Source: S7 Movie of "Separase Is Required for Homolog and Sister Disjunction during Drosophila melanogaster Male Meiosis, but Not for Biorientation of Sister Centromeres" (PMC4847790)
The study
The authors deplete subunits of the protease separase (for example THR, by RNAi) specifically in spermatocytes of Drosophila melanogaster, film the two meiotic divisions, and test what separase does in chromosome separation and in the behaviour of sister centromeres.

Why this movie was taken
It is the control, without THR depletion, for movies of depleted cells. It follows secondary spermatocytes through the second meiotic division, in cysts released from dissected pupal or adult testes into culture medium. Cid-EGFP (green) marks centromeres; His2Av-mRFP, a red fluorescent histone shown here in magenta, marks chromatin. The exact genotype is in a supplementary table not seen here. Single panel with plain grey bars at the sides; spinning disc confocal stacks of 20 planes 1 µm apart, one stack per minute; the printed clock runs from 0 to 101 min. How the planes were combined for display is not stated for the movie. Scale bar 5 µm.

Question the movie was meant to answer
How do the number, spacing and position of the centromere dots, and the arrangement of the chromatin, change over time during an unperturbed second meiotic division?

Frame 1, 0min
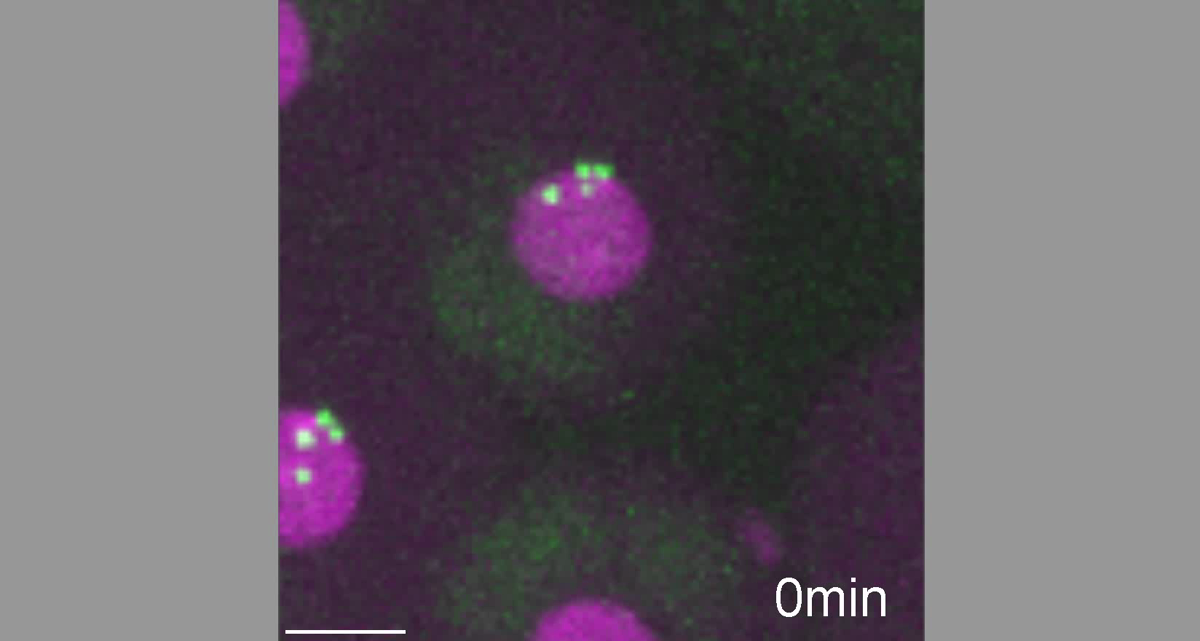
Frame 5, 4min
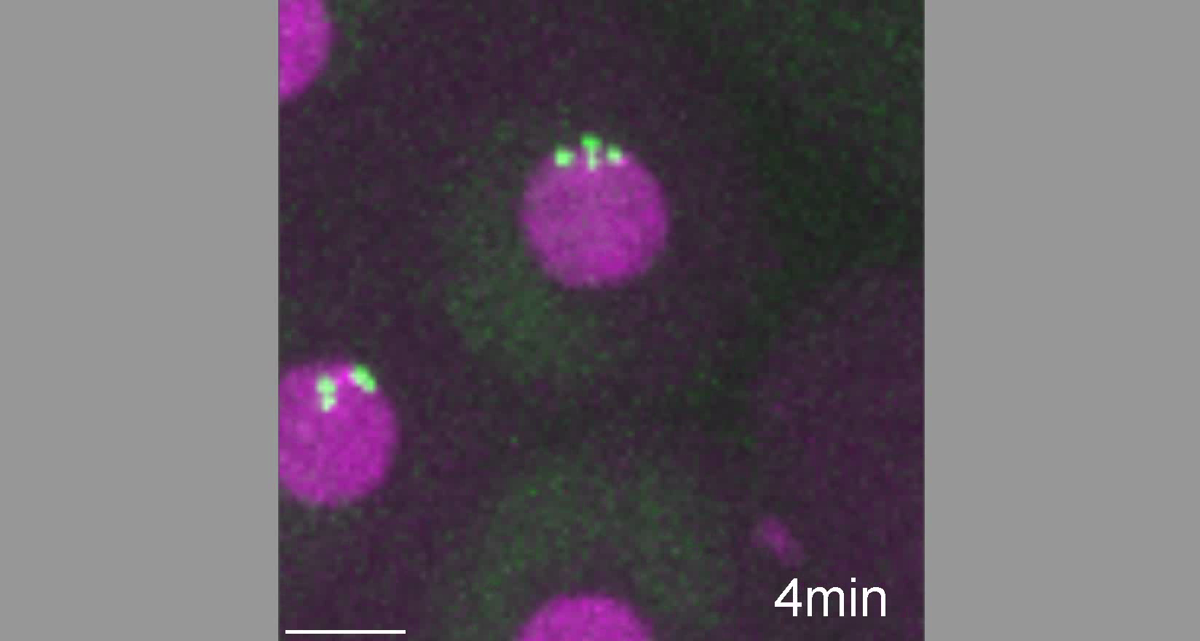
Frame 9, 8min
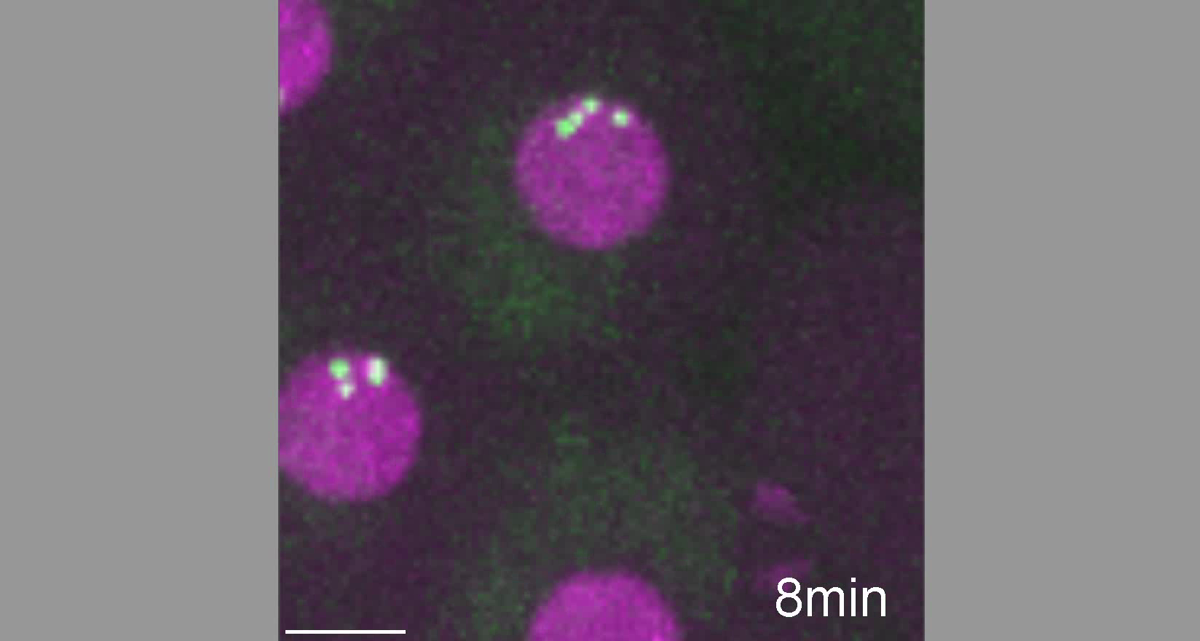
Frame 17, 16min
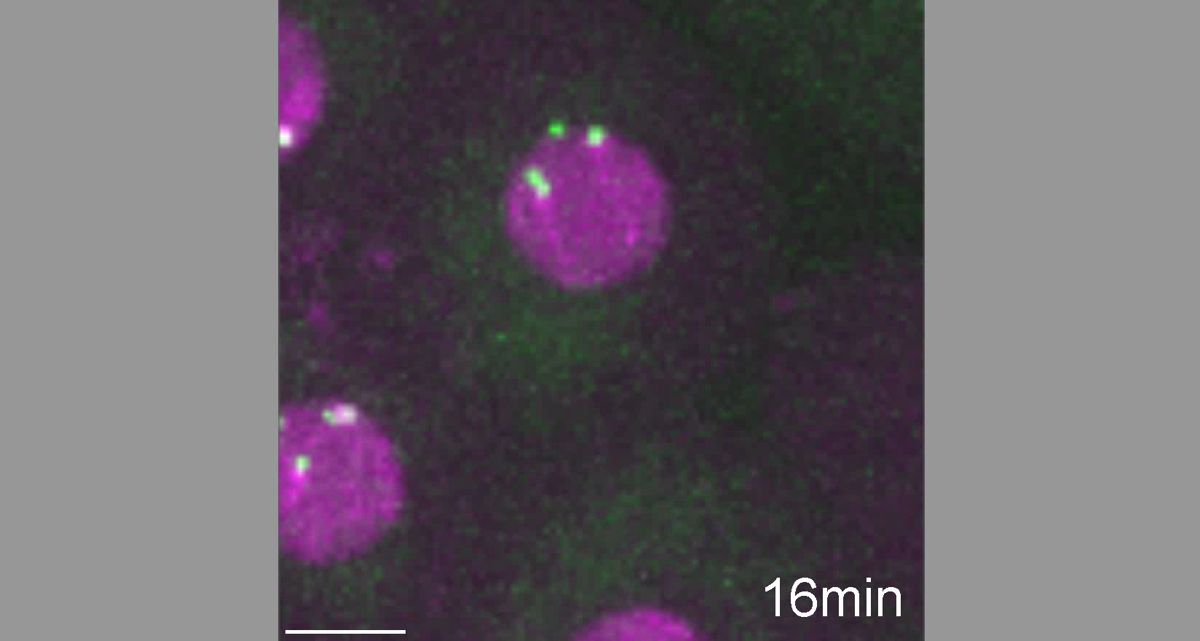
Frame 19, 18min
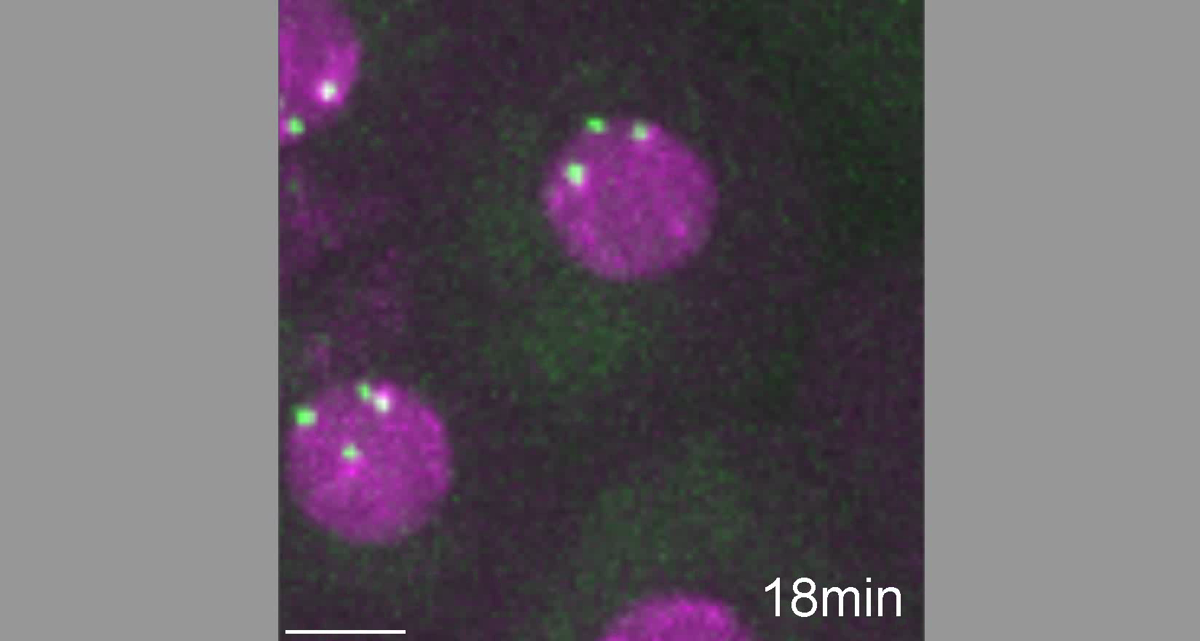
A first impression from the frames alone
Mitochondria-like signal lies opposite the centromeres before meiosis II, then moves to the centromere side only in spermatids. Seen: at 0-21 min the diffuse cytoplasmic patch of the central cell lies mainly on the nuclear side away from the four Cid-EGFP dots. The lower cell's patch also faces a part of its nucleus that shows no dots. After anaphase (63-77 min) the V-shaped signal again lies away from the centromere cap. From about 83-94 min, patches appear on the cap side and compact there, and the corner and edge spermatids end with signal beside their centromere side. Established: mitochondria line the spindle and later form a nebenkern near the basal body. Inference: the first layout is passively inherited from the spindle midzone side, whereas an active, spermatid-specific step relocates mitochondria to the centromere/centrosome pole. That step would be absent after meiosis I even though the starting geometry is the same. The neighbour fits less well, with signal on more than one side.

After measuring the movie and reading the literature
Spermatid mitochondria-like haze gathers at the centromere side
In the one fly sperm precursor that could be followed throughout, a diffuse mitochondria-like glow went from the far side of the nucleus to the centromere side after the second meiotic division, which did not happen in three cells filmed after the first division; mitochondria gathering at that place in early spermatids is already described.

What could not be tested comes first. There is no mitochondrial or centriole marker, no z stack, and no disturbance of microtubules or motors. That the haze is mitochondria, that it seeks the centriole, and that the step is active are therefore inferences.

A diffuse green haze forms sheets along the spindle and ends as a rounded body beside each spermatid nucleus, the shapes of meiotic mitochondria and the nebenkern. No listed transgene marks mitochondria.

A clean switch was followed in 1 of 2 trackable control spermatids. In the central one the haze lies behind the nucleus just after division: cap side 0.4, opposite side 13.8 at frame 77. At frame 89 it is 26.3 against 14.6, and at frame 101 37.9 against 6.9. Several patches redistribute. The cap also rotates about 50 degrees, while the haze moves about 115 degrees the other way. Two further spermatids show only the end state, with haze tightly at the centromere side. The lower-left spermatid does not fit a simple switch: cap-biased at frames 67-70, opposite at about 85-94, cap-biased again at frame 100, with overlapping neighbours.

The first half of the claim is weaker. Before meiosis II the central haze sits 90 to 120 degrees from the dots, and its bias has vanished by frame 19 (5.6 against 5.8).

The predicted absence after meiosis I holds in S5: 0 of 3 cells reverse, although filming runs to chromatin condensation. Two keep the haze away from the centromeres and one becomes even. This agrees with an inherited midzone-side layout and a later step confined to spermatids, at these small numbers.

Are centromeres the target or only markers of the old pole? Separase-depleted cells (S8) do not decide: one nucleus has haze away from its bridge-facing centromeres (3.3 against 16.5 at frame 100), the other has it beside them (15.1 against 0.6 at frame 101).

The source passages found do not discuss the haze. Fig 4A shows the end state without comment. S7 Fig, which covers meiosis I, was not opened. The core event is established: mitochondria of early spermatids aggregate at the side of the nucleus where the centriole resides. Recent work reports dispersal after meiosis I and a nebenkern only after meiosis II. What remains is the timed comparison of both divisions against centromeres and the off-centromere bias in 2 of 3 cells after meiosis I. The finding is real in its main part, ordinary in its explanation, and of low interest.

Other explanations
1. Nuclear/cap rotation past a stationary haze: FOR, cap turns about 50 deg in the central cell and dots visibly turn in the lower-left cell. AGAINST, haze turns about 115 deg the other way and patches appear above the cap. Sole cause 0.1; contributor about 0.9.
2. Projection or focus: FOR, one 2D display, overlapping cells. AGAINST, gradual change over 12 min with cap side rising and opposite side falling, two spermatids ending alike. 0.1.
3. Haze is not mitochondria (autofluorescence, or GFP in another compartment): FOR, no marker. AGAINST, shapes match meiotic mitochondria and nebenkern. 0.07.
4. Spermatid specificity is only short filming after meiosis I: AGAINST, S5 reaches chromatin condensation without reversal in 0 of 3. 0.1.
5. Haze attracted to centromeres themselves: S8 is 1 nucleus for, 1 against. 0.1.

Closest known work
NEAREST, PMC2253521 (opened): in the coalescence stage of early spermatids, mitochondria aggregate to the side of the nucleus where the centriole resides. Same place and stage; differs in no centromere reference, no live timing in the passage, no comparison with meiosis I.
PMC12562674 (opened): mitochondria ribbon-like on the central spindle, dispersed into the cytoplasm after cytokinesis I, a nebenkern only after meiosis II. Same contrast in outline; differs in that S5 keeps a bias away from the centromeres in 2 of 3 cells.
PMC4986964 (opened): mitochondria migrate near the nucleus after meiosis, aggregate and fuse; no side or timing in the passages read.
PMC7765066 (opened): dense complex opposite the nebenkern; mitochondrial derivatives anchored at the centriole adjunct.
PMC11012351 (opened): nothing on the side of the nucleus in the passages read.
PMC10450580 (not opened; abstract): mitochondrial ball beside premeiotic nuclei, earlier stage.
LEFT AS NEW: only the timed comparison of both divisions against centromeres, with n = 1 reversal against 0 of 3.

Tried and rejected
Dot glare as source of the cap-side signal. Pure nuclear rotation. Bleaching or background drift. S9 as a repeat (one chromatin mass, no usable cap). S1 as a centrosome reference (no centromere marker). S8 as a test of pole against centromere (1 nucleus each way). Track values at S7 frames 22-28, when the nucleus disperses, were not used; some S5 frames of the top and left cells had no valid measurement.

